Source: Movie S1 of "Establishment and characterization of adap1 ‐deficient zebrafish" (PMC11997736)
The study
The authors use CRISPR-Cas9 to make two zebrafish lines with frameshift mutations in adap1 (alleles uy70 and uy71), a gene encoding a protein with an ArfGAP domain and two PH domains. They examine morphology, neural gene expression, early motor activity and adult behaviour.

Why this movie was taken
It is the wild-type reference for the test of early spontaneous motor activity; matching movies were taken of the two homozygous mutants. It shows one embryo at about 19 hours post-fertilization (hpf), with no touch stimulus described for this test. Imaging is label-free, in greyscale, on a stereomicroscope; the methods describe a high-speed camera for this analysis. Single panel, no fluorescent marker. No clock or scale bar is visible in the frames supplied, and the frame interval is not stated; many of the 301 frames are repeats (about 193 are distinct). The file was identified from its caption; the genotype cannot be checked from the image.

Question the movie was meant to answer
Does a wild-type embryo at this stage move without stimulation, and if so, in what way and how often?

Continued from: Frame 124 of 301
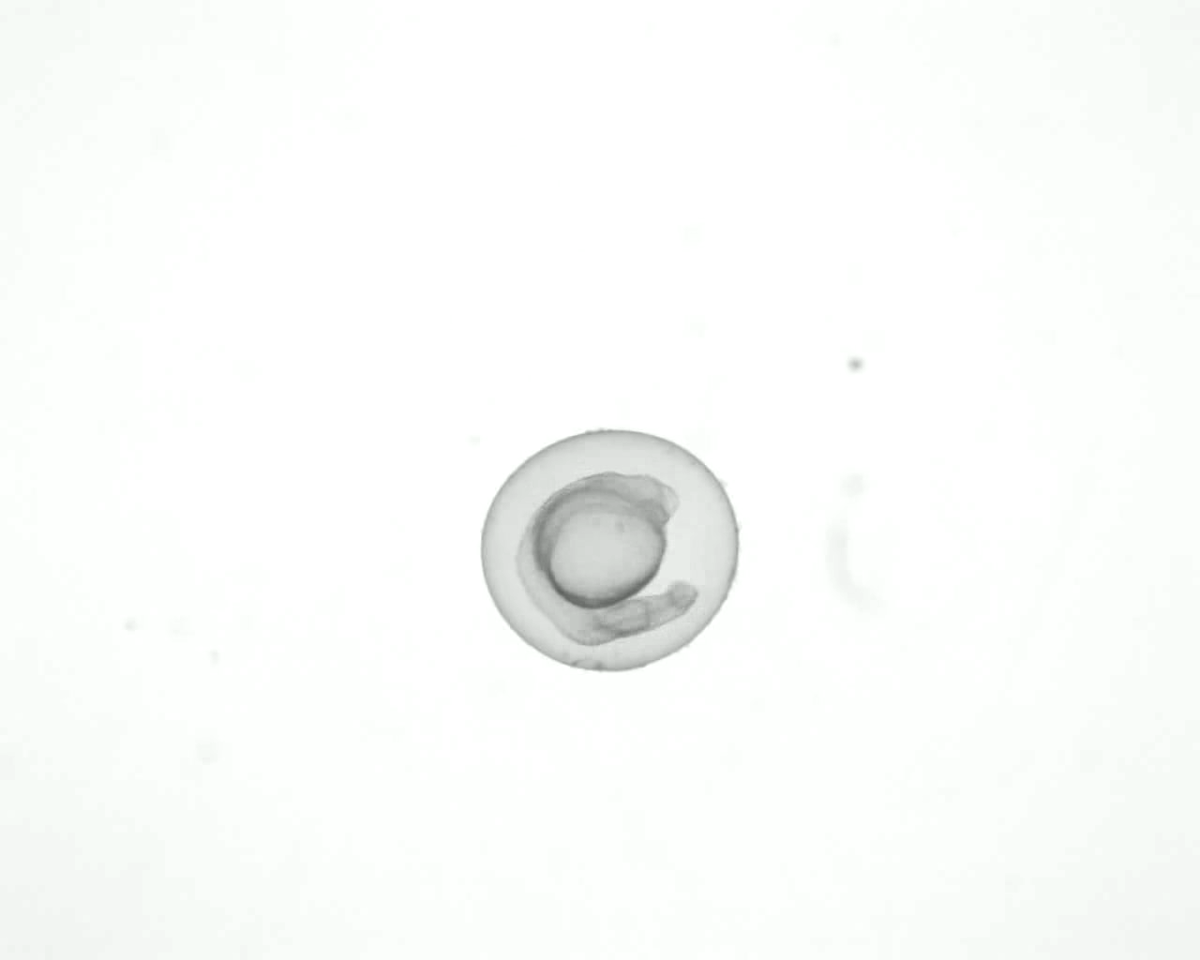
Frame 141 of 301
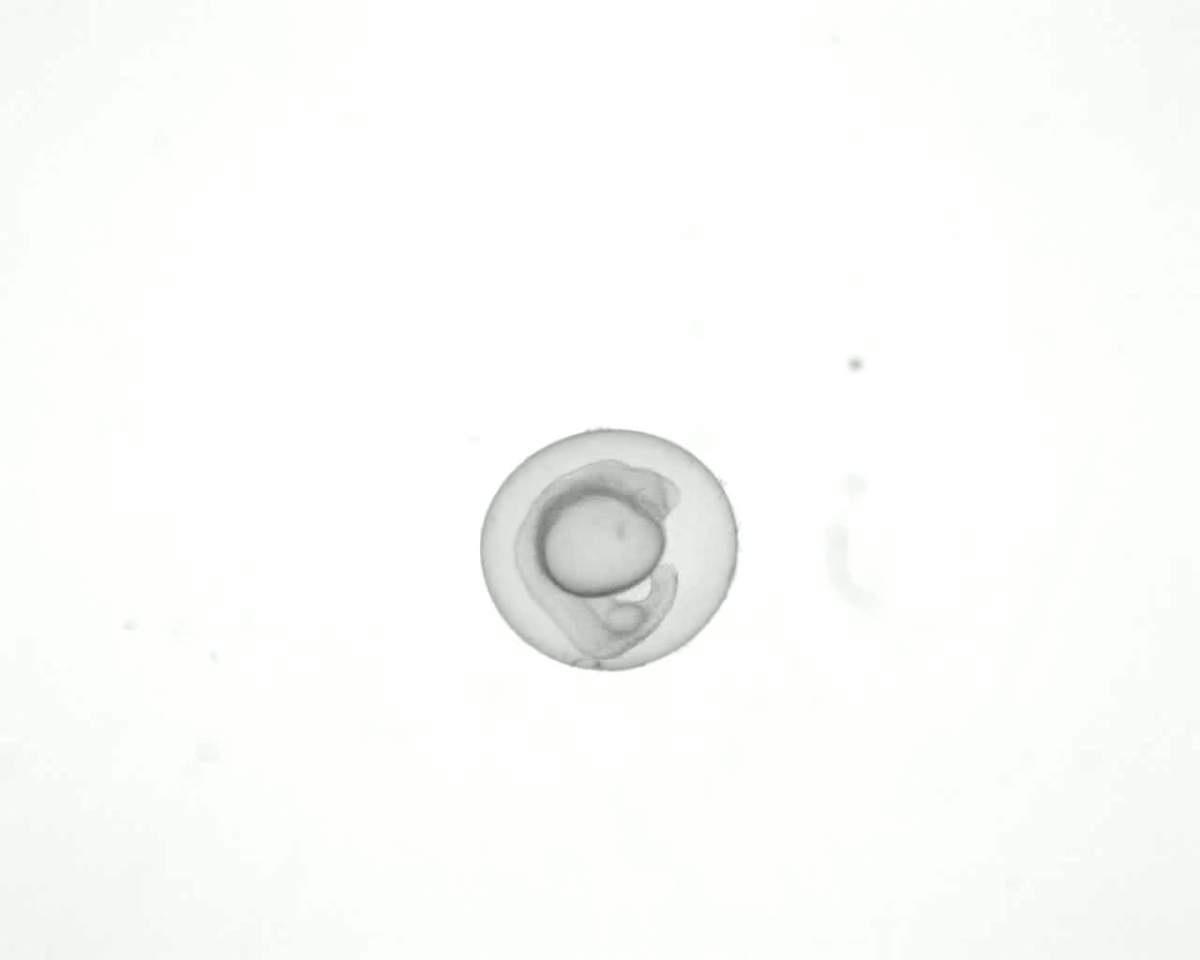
The embryo lets its third coil go slowly and then reopens it abruptly, repeating the course of the first coil. Frame 124 was probably near the peak, because from there to frame 138 the tail stays dense and overlapped while drifting in from the chorion toward the yolk. This fits decaying tension in the somite muscle after the motor neuron burst, though weak residual contraction is possible.

Between frames 138 and 141 the tail unfolds into a broad arc, a gap opens below the yolk, and the yolk extension shows again as a rounded lobe. The sudden change of pace suggests that the opposite side of the cord has fired, as after the first coil. The trunk bend now lies against the chorion, so elastic push-off could contribute. Frame 141 cannot yet show whether the body will carry on into a fourth bend.

The third bend was held for only about 13 frames and the first for about 16, while the second lasted about 44 with the tail-tip flick in its middle. Probably a strong burst failed there and left only a weak one, rather than the bursts coming in pairs.

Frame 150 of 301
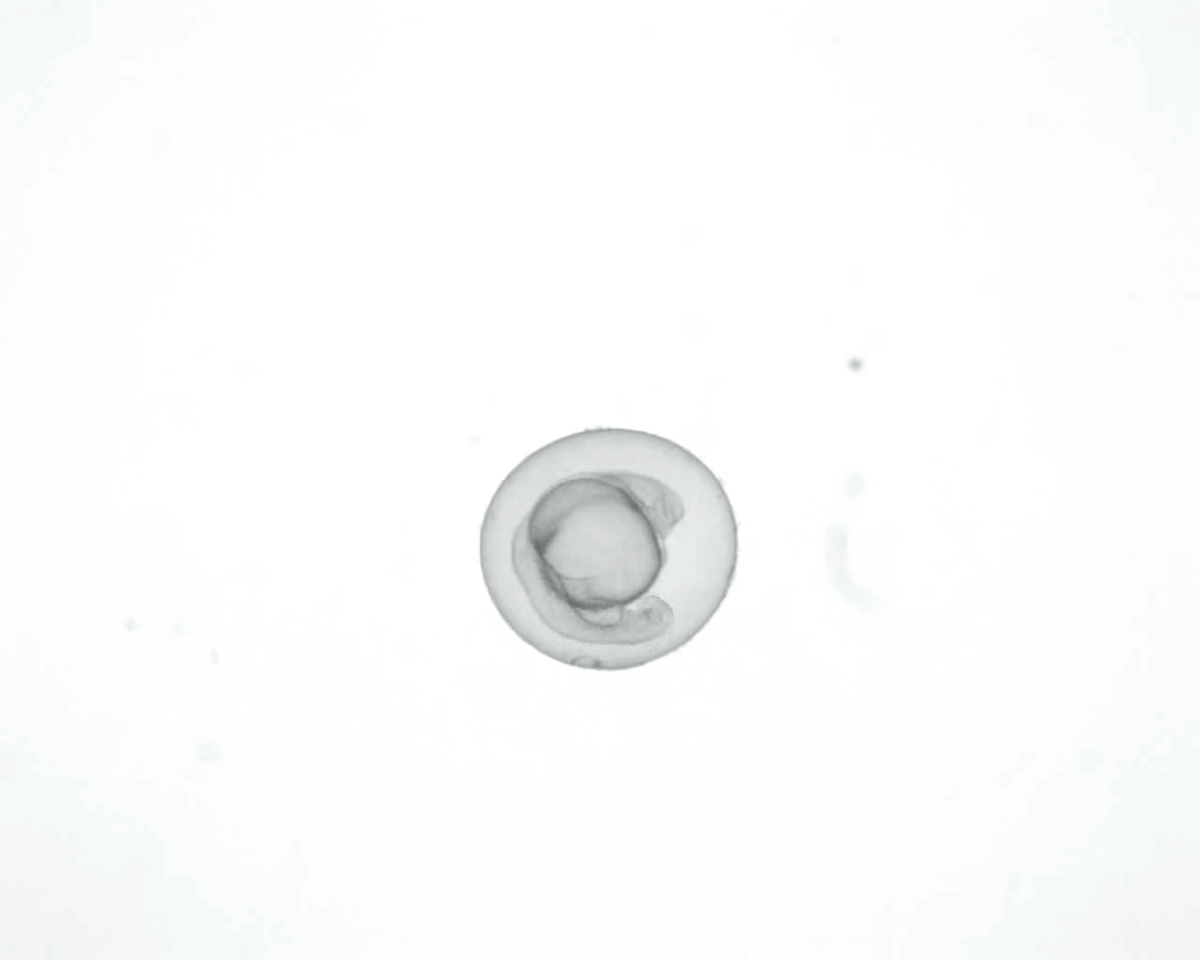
The embryo carries its reopening into a fourth strong bend, which favours a new muscle contraction over the elastic push-off considered at frame 141. By frames 143 and 144 the tail is a broad arc around the yolk extension with its flank facing the viewer. The body does not rest there: by frame 147 the trunk has drawn away from the chorion, and a dark band begins to cross the yolk as the anterior trunk slips off its outer rim. Push-off could start such a swing but would hardly bend the body past its open posture.

The posture resembles the second bend, so probably the same side is active again, supporting left-right alternation, although body roll still prevents naming that side. The tail tip shortens into a blunt hook by frame 150, probably curling toward or away from the viewer. Fine creases appear on the yolk next to the yolk extension by frame 147, probably where the bending trunk squeezes the yolk's thin covering layers. The trunk changes less after frame 147, so the contraction may be nearing its peak.

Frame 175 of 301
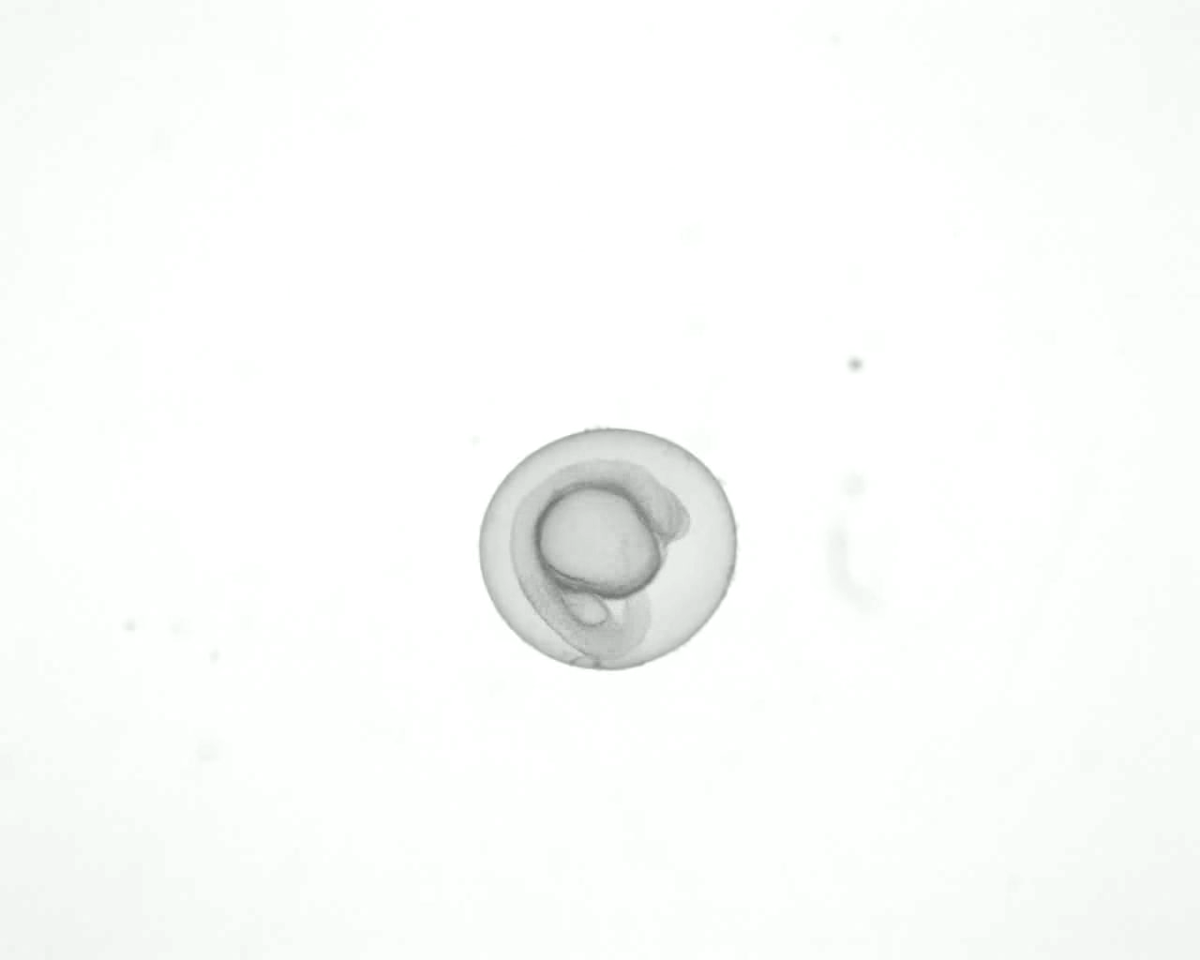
The embryo peaks in its fourth bend, eases out of it slowly, then swings quickly back through its open posture. The contraction was still building slightly at frame 150: by frame 154 the tail has narrowed to a blunt, dark tip, and it holds nearly still to frame 158. From there to frame 167 the tail broadens gradually and the trunk bend sags toward the chorion, which fits somite muscle losing tension after the motor neuron burst.

Between frames 167 and 175 the pace rises. The dark band retreats to the yolk's edge, the trunk runs along the outer rim again, and the tail swings away from the yolk, leaving a gap. The yolk creases flatten toward the edge as the trunk leaves. Probably the opposite side of the cord is starting to fire, as after the second bend, though elastic recoil alone could reach this open posture.

This bend was held for about 21 frames, less than half as long as the second, so that long hold looks like the exception. This fits a strong burst having failed once in an otherwise repeating rhythm.

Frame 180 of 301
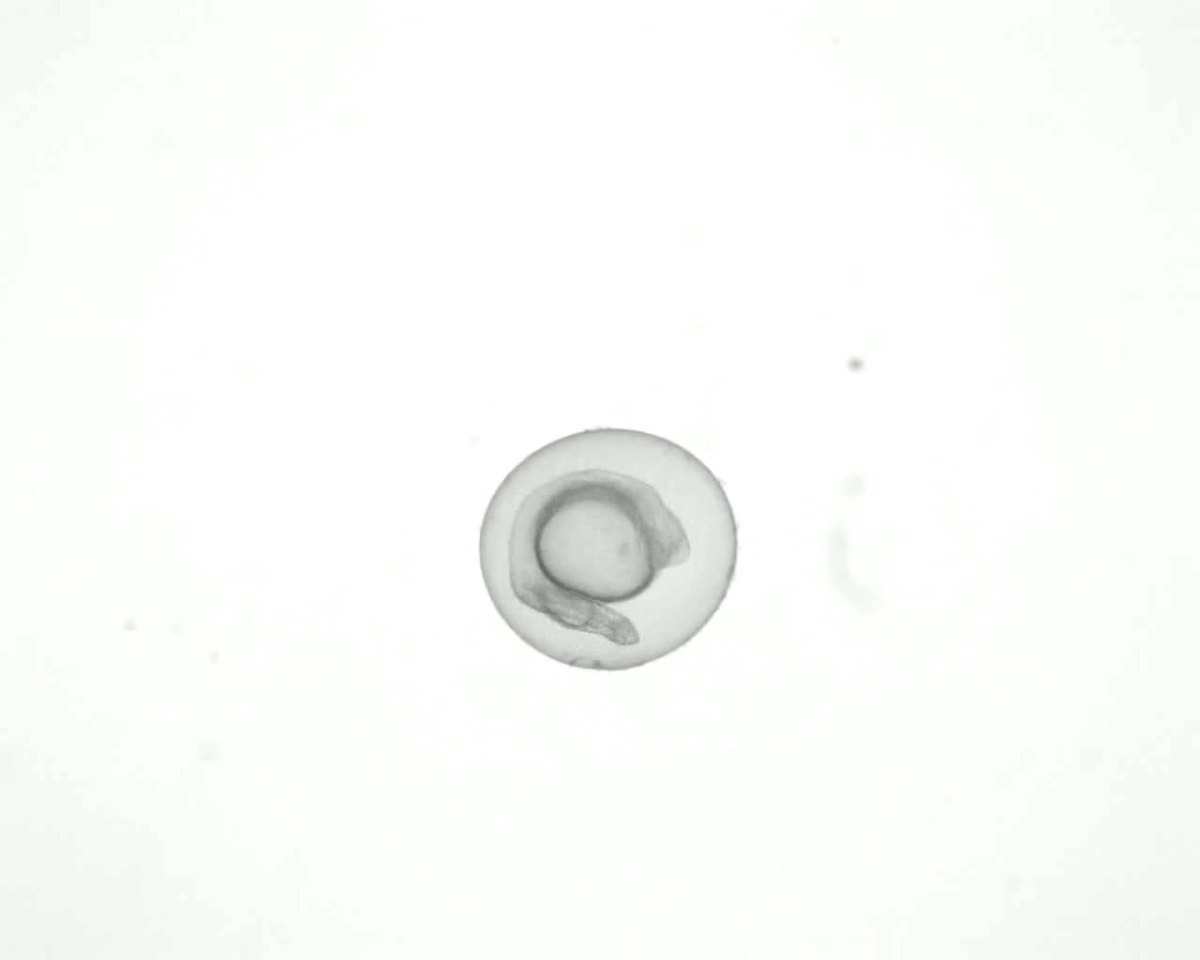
The embryo carries its swing into a fifth strong bend, so a new muscle contraction now explains the movement better than the elastic recoil I left open at frame 175. The tail starts to shorten by frame 176, loses its broad arc by frame 177, and by frame 178 is a dense band pointing away from the trunk, with the rounded outline of the yolk extension overlapping it. It changes little to frame 180, so the contraction is probably near its peak.

The head and anterior trunk roll over the yolk in the same few frames, broadening the dark band along its rim, which fits counter-rotation against the bending tail.

This posture matches the first and third coils, while the second and fourth share the other form. Five strong bends in strict turn strengthen the case for left-right alternation. One possible reason is refractoriness, which would keep the just-active side quiet while the other fires. Inhibition across the cord is less certain at this age, since in other recordings glycinergic bursts join the activity only by 20 to 21 hpf (PMC3525839). The movie shows only the postures, not which side is firing.

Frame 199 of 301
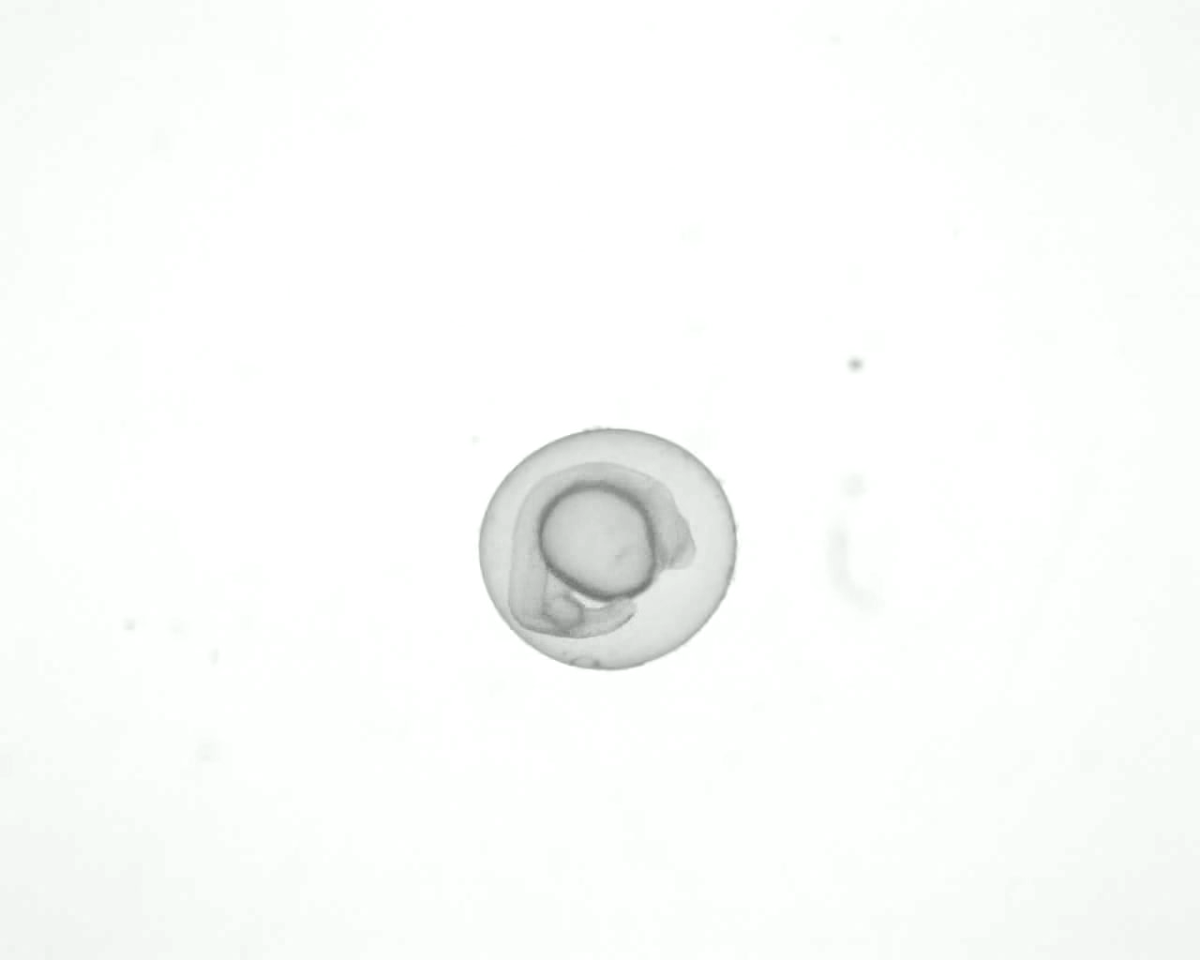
The embryo lets its fifth coil go slowly, then reopens it abruptly, as it did after the first and third coils. From frame 180 to 196 the tail stays dense and overlapped while drifting from the chorion toward the yolk, which fits somite muscle losing tension after the motor neuron burst. Prolonged weak firing could also slow the release: in other recordings, the pacemaker interneurons of the coiling circuit can depolarize for about a second at a time (PMC3525839), but without a frame interval I cannot compare durations.

Between frames 196 and 199 the tail broadens into an arc, a gap opens beside the yolk, and the yolk extension reappears as a rounded lobe. The dark band along the yolk thins as the head and anterior trunk roll back, probably reversing their counter-rotation. Opposite-side motor neurons have probably begun firing, although the trunk bend lies near the chorion and could be springing off it. Only movement beyond this open posture would support a sixth bend.

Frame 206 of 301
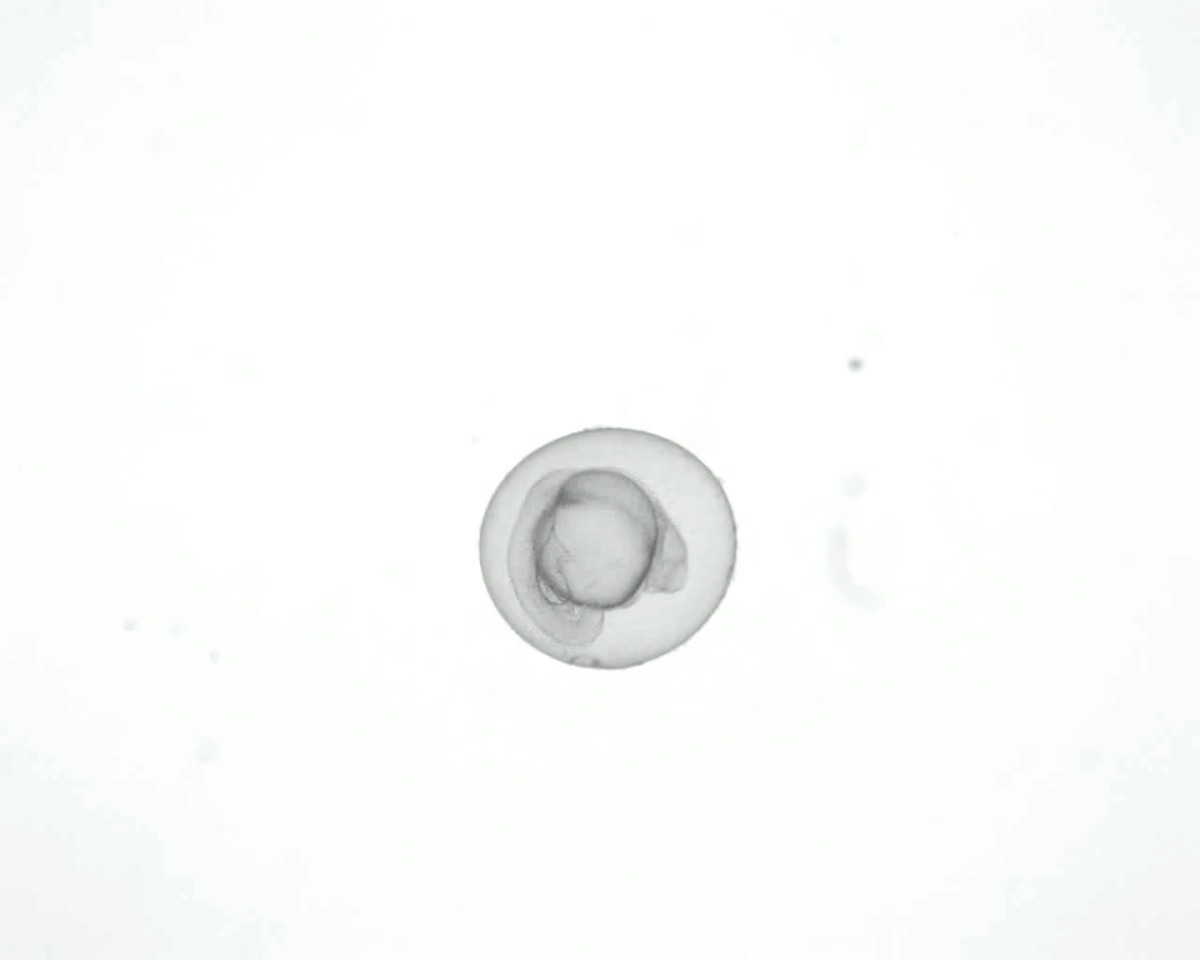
The embryo goes beyond its open posture into a sixth strong bend, so a new muscle contraction explains this swing better than spring-off from the chorion alone. By frame 201 the tail is a broad arc with the yolk extension plain inside it, and the trunk has drawn away from the chorion. By frame 203 the anterior trunk has slipped off the yolk's outer rim, leaving a dark band across the yolk. Changes are smaller from there to frame 206, but the tail still curls tighter and hides most of the yolk extension, so the contraction may not have peaked.

The posture matches the second and fourth bends, extending the strict turn-taking to six and fitting left-right alternation.

Fine creases return on the yolk beside the trunk from about frame 203, as they did in the fourth bend. The yolk's thin covering layers are probably buckling where the bending body squeezes them, though overlapping tissue edges could look similar. In so transparent an embryo, their depth is unclear, so they do not reveal the active side.

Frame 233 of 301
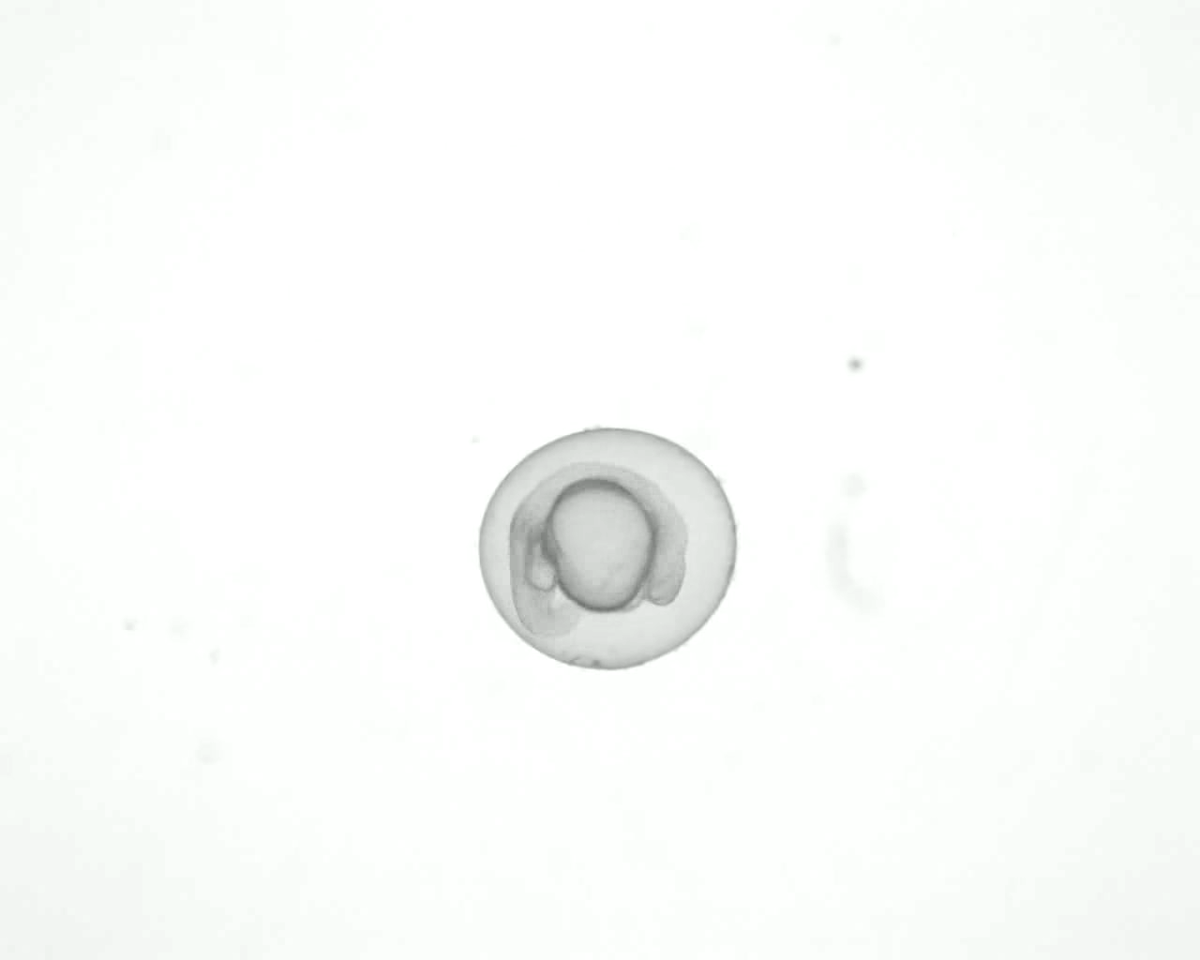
The embryo peaks in its sixth bend, relaxes slowly, then swings back quickly, probably as a seventh burst begins. The contraction was still building at frame 206: by frame 211 the tail has narrowed to a slim band with a blunt tip, and it stays so to frame 215. From there to frame 224 it loosens gradually and the yolk extension starts to show again, fitting decaying tension in the somite muscle or weak residual firing.

The change then speeds up. By frame 229 the tail is a broad arc, and by frame 233 the dark band has left the yolk, the trunk follows the outer rim, and the tail has swung away from the yolk. The trunk also darkens and bends more sharply beside the yolk extension, hinting at a new fold, though recoil and body roll remain possible.

The yolk creases last through the bend and are gone by frame 233, which supports temporary buckling under the bent trunk, although rolling could also hide them.

